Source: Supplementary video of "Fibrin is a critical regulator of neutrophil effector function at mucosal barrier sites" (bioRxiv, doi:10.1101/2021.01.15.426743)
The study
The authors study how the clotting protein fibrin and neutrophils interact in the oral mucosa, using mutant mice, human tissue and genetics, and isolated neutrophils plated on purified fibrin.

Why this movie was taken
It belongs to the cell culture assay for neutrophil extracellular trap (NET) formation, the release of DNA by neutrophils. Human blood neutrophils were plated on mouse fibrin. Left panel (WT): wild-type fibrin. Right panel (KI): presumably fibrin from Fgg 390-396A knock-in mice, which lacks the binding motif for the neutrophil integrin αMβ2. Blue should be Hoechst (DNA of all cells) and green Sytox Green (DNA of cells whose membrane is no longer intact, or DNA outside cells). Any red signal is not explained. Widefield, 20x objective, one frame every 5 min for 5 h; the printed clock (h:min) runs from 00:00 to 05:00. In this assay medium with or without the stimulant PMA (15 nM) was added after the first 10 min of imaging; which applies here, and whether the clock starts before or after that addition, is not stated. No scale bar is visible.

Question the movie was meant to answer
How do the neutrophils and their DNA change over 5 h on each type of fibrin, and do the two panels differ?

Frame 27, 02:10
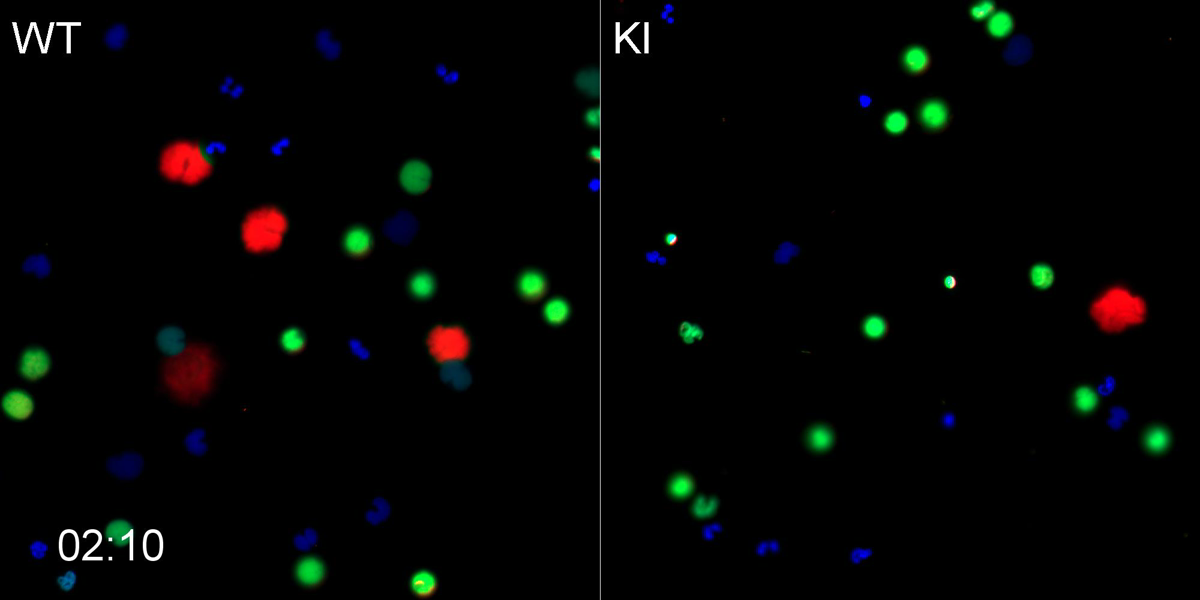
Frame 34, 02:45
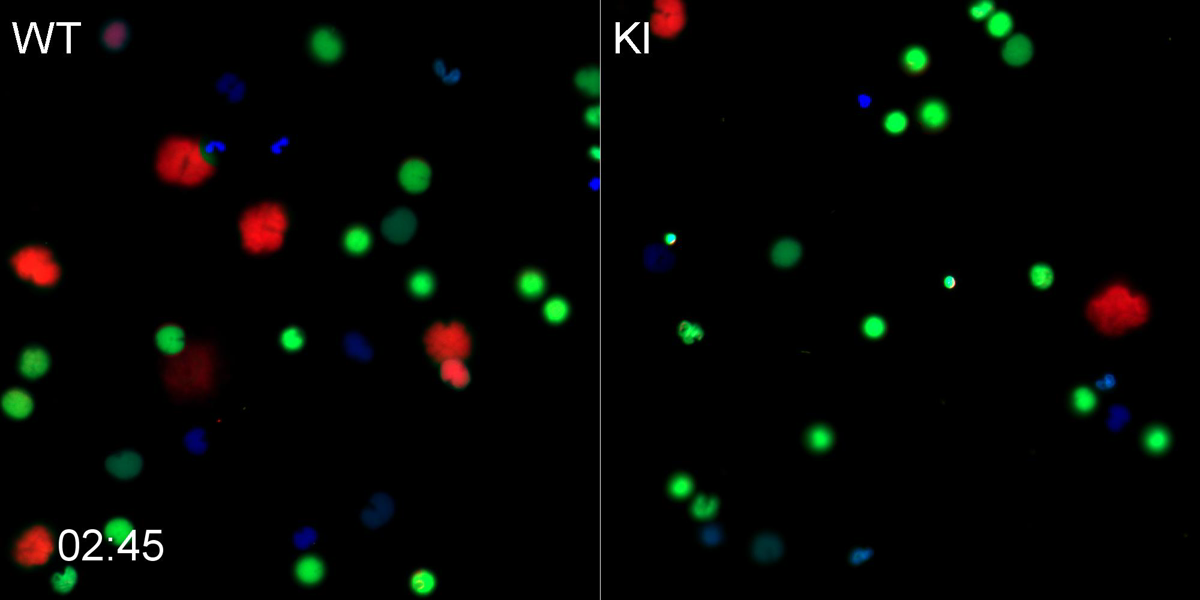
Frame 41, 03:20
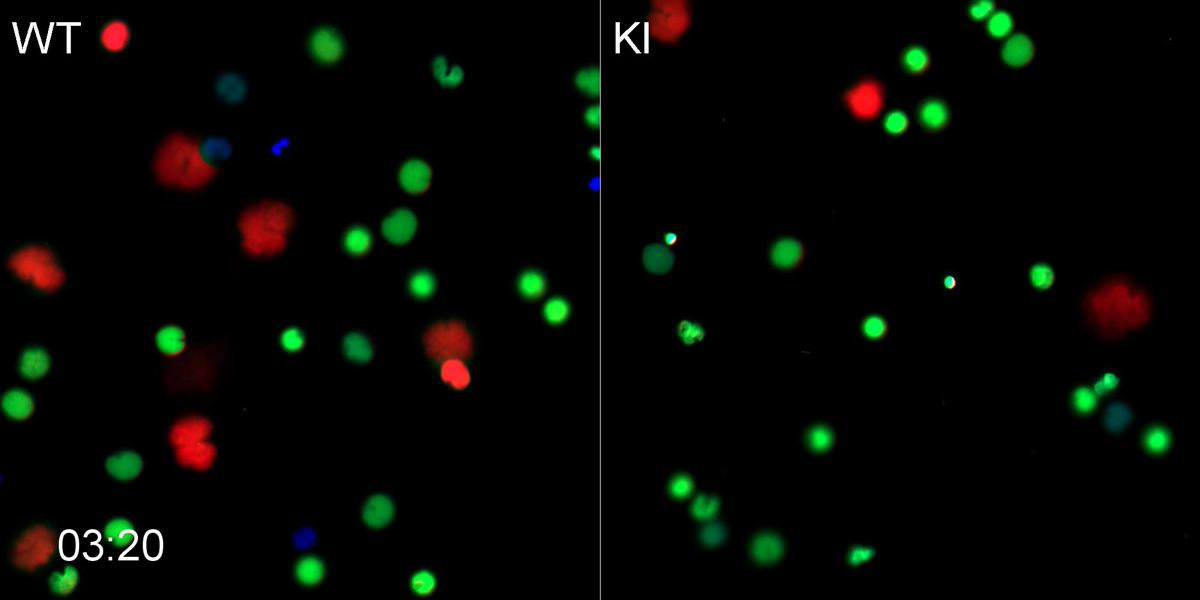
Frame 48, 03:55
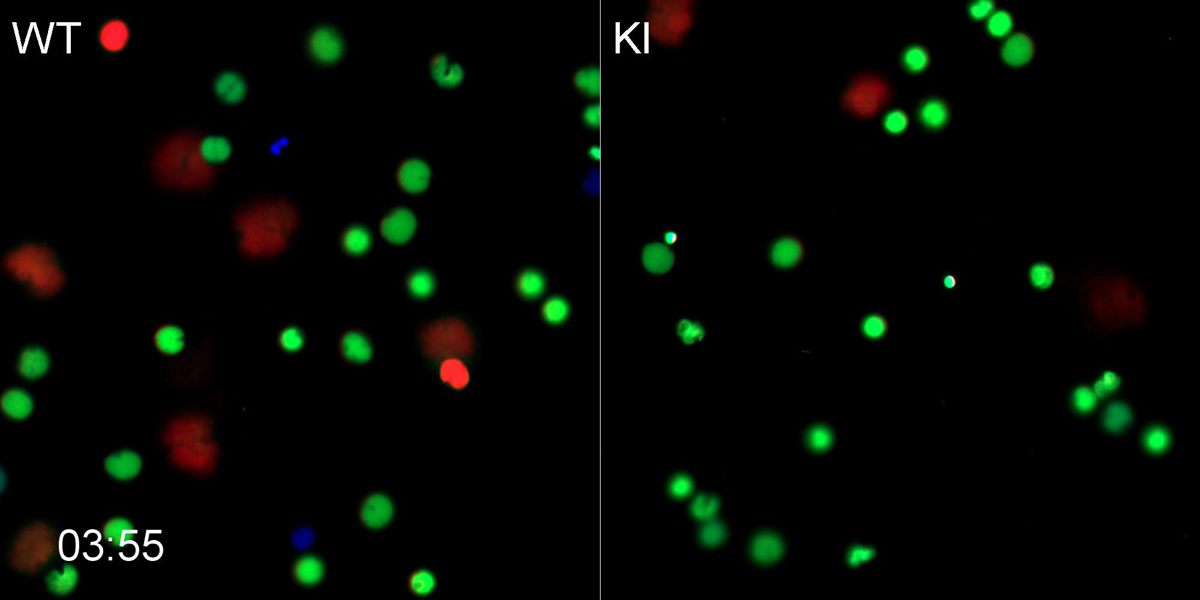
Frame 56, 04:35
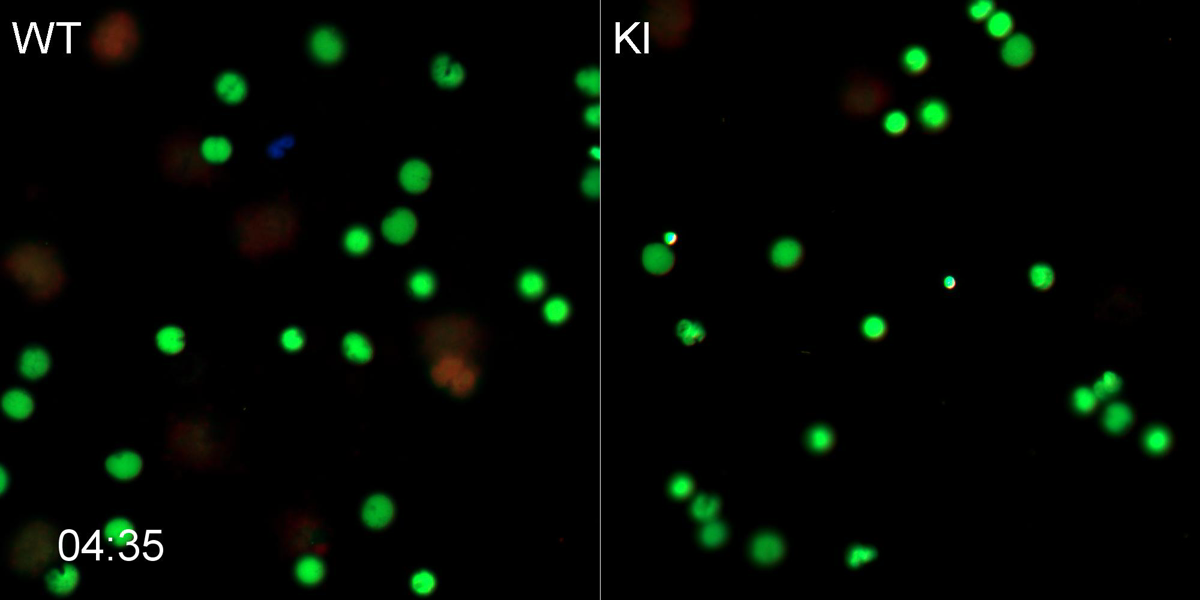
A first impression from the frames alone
Two leaky nuclei hold their chromatin compact for two hours or more, then burst within about 5 min of each other. Seen: both nuclei admit Sytox (one from 02:00, one from about 02:25), become the most Sytox-intense bodies in the field without spreading, and lose their compact outline by 04:25 and 04:30. They are almost gone by 04:50. In the usual NET account, decondensed chromatin escapes when the membrane tears, so a permeable cell that stores dense chromatin this long and then releases it is unusual. Inference: lamina or residual cytoskeleton holds the DNA until slow proteolysis cuts it. The near-synchrony of two distant cells may be chance.

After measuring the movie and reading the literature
Two leaky neutrophils burst two hours later
On normal fibrin, two of 17 neutrophils that had let a DNA dye in for about two hours or more, without spilling their DNA, suddenly spilled it late in the movie, whereas nearly all other spilling cells did so within about five minutes of letting the dye in.

What could not be tested comes first. The movie has no marker for membrane, lamina, actin or protease, no z-stack and no second field, so why these nuclei held their DNA, and why they let it go, is not shown.

The event itself is real. Neutrophils forming extracellular traps swell and round their lobed nucleus, lose membrane integrity and spill DNA. WT nucleus A admitted Sytox at 02:00 and spread at 04:30; nucleus B at 02:25 and 04:25. Their Hoechst areas were steady meanwhile. At release the Hoechst peak halved in one 5 min frame while the area grew. The field did not move, and the other 39 intact Sytox-positive nuclei kept 94-106% of their Hoechst signal to the end.

Counting changes the meaning. Of 12 measurable bursts, nine released within one frame of dye entry, one KI cell after about 20 min, and A and B after 2-2.5 h. So release long after entry is rare among bursts. But holding the DNA is not rare: by 04:20, 17 WT and 14 KI nuclei had been dye-positive for at least 110 min, and only A and B released by 05:00. The first reader's idea that long holding is unusual is therefore wrong; the late release is the unusual part. Two of 17 against none of 14 does not establish a WT effect.

Other parts also fall. Red is not a dye: the authors subtract the last Sytox image, show the remainder red as NETosis and the rest green as apoptosis. Red must vanish at 05:00. It is clipped and shown at higher gain, so these nuclei are not shown to be the brightest. They were not compact in the resting sense, having swollen about 2.7-fold before or as dye entered. The 5 min coincidence has roughly a 9% chance in a simple model and was picked after the fact.

I favour a stalled NETosis-like state that later gives way (0.55) over late lysis of cells that died otherwise (0.3). Published work already has swelling then rupture and dye entry before release; after ionomycin some cells do not finish, although timing is said to be consistent once begun. I found no measured two-hour gap in the passages read, and Thiam 2020 could not be opened. The source paper does not mention the delay; its supplementary images could not be displayed.

One modest consequence follows: had filming stopped at 04:20, the authors' rule would have counted both cells as apoptotic.

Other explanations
1. Late lysis of a cell dead by another route (secondary necrosis): for, until release A and B fall in the Hoechst range of the green cells, which the authors call apoptotic; against, both nuclei swelled and lost lobes first, and the DNA spread like the other bursts. But swelling is not specific, as many green cells are also round. About 0.3.
2. External trigger (medium movement, light dose, diffusing proteases; A touches an earlier burst): for, 5 min coincidence and another WT burst at frame 51; against, 39 other intact Sytox+ nuclei unchanged, B isolated. About 0.1.
3. Processing, focus or drift artefact: the red display is processed, but Hoechst shows the same step and the controls do not. About 0.05.
Chromatin spread out of focus during the hold is not excluded without a z-stack, though edges stay sharp and area steady.

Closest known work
Nearest opened: PMC6138659 (Neubert 2018, passages). Same: PMA human neutrophils, swelling (56 min) to maximum (82 min), then rupture with release (mean 116 min). Differs: rupture and release are one event; no permeable hold of hours in the passages read. Left as new: two examples of release 2-2.5 h after dye entry.
PMC13012954 (passages): dye becomes visible at initial loss of membrane integrity, before DNA release; so the intermediate is known. Not kept as a separate class; hourly frames.
PMC5423591 (passages): ionomycin makes cells PI-positive first, PI-positive material leaks later; different stimulus.
PMC7502743 (passages): Thiam authors' reply; after ionomycin not all cells complete NETosis, and once begun events have a consistent timing. The first supports stalling; the second speaks against widely variable intervals.
PMC11384698 (passages): nesprin-1, lamin B receptor and actin break down over 30-120 min, calpeptin reduces externalisation; possible mechanism only.
PMC10418979 (passages): staged swelling and release, no such delay found.
PMC7366688 (passages): fibrinogen delays ionomycin NETosis, not PMA.
Thiam 2020, PMC7132277, could not be opened.

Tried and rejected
Drift, focus and repeated frames: rejected. Red as a separate stain: rejected. Brightest-in-field: not supported. Long hold as unusual: rejected, 31 of 41 intact Sytox+ nuclei at frame 53 had held at least 110 min. Coupled synchrony: not supported. WT/KI difference: 2 of 17 against 0 of 14, not testable. Four bursts mis-positioned in a check were remeasured in a check (three recovered, one not); a check mis-placed another (W4), for which a check is used. A check hold times included merged objects and are replaced by a check.

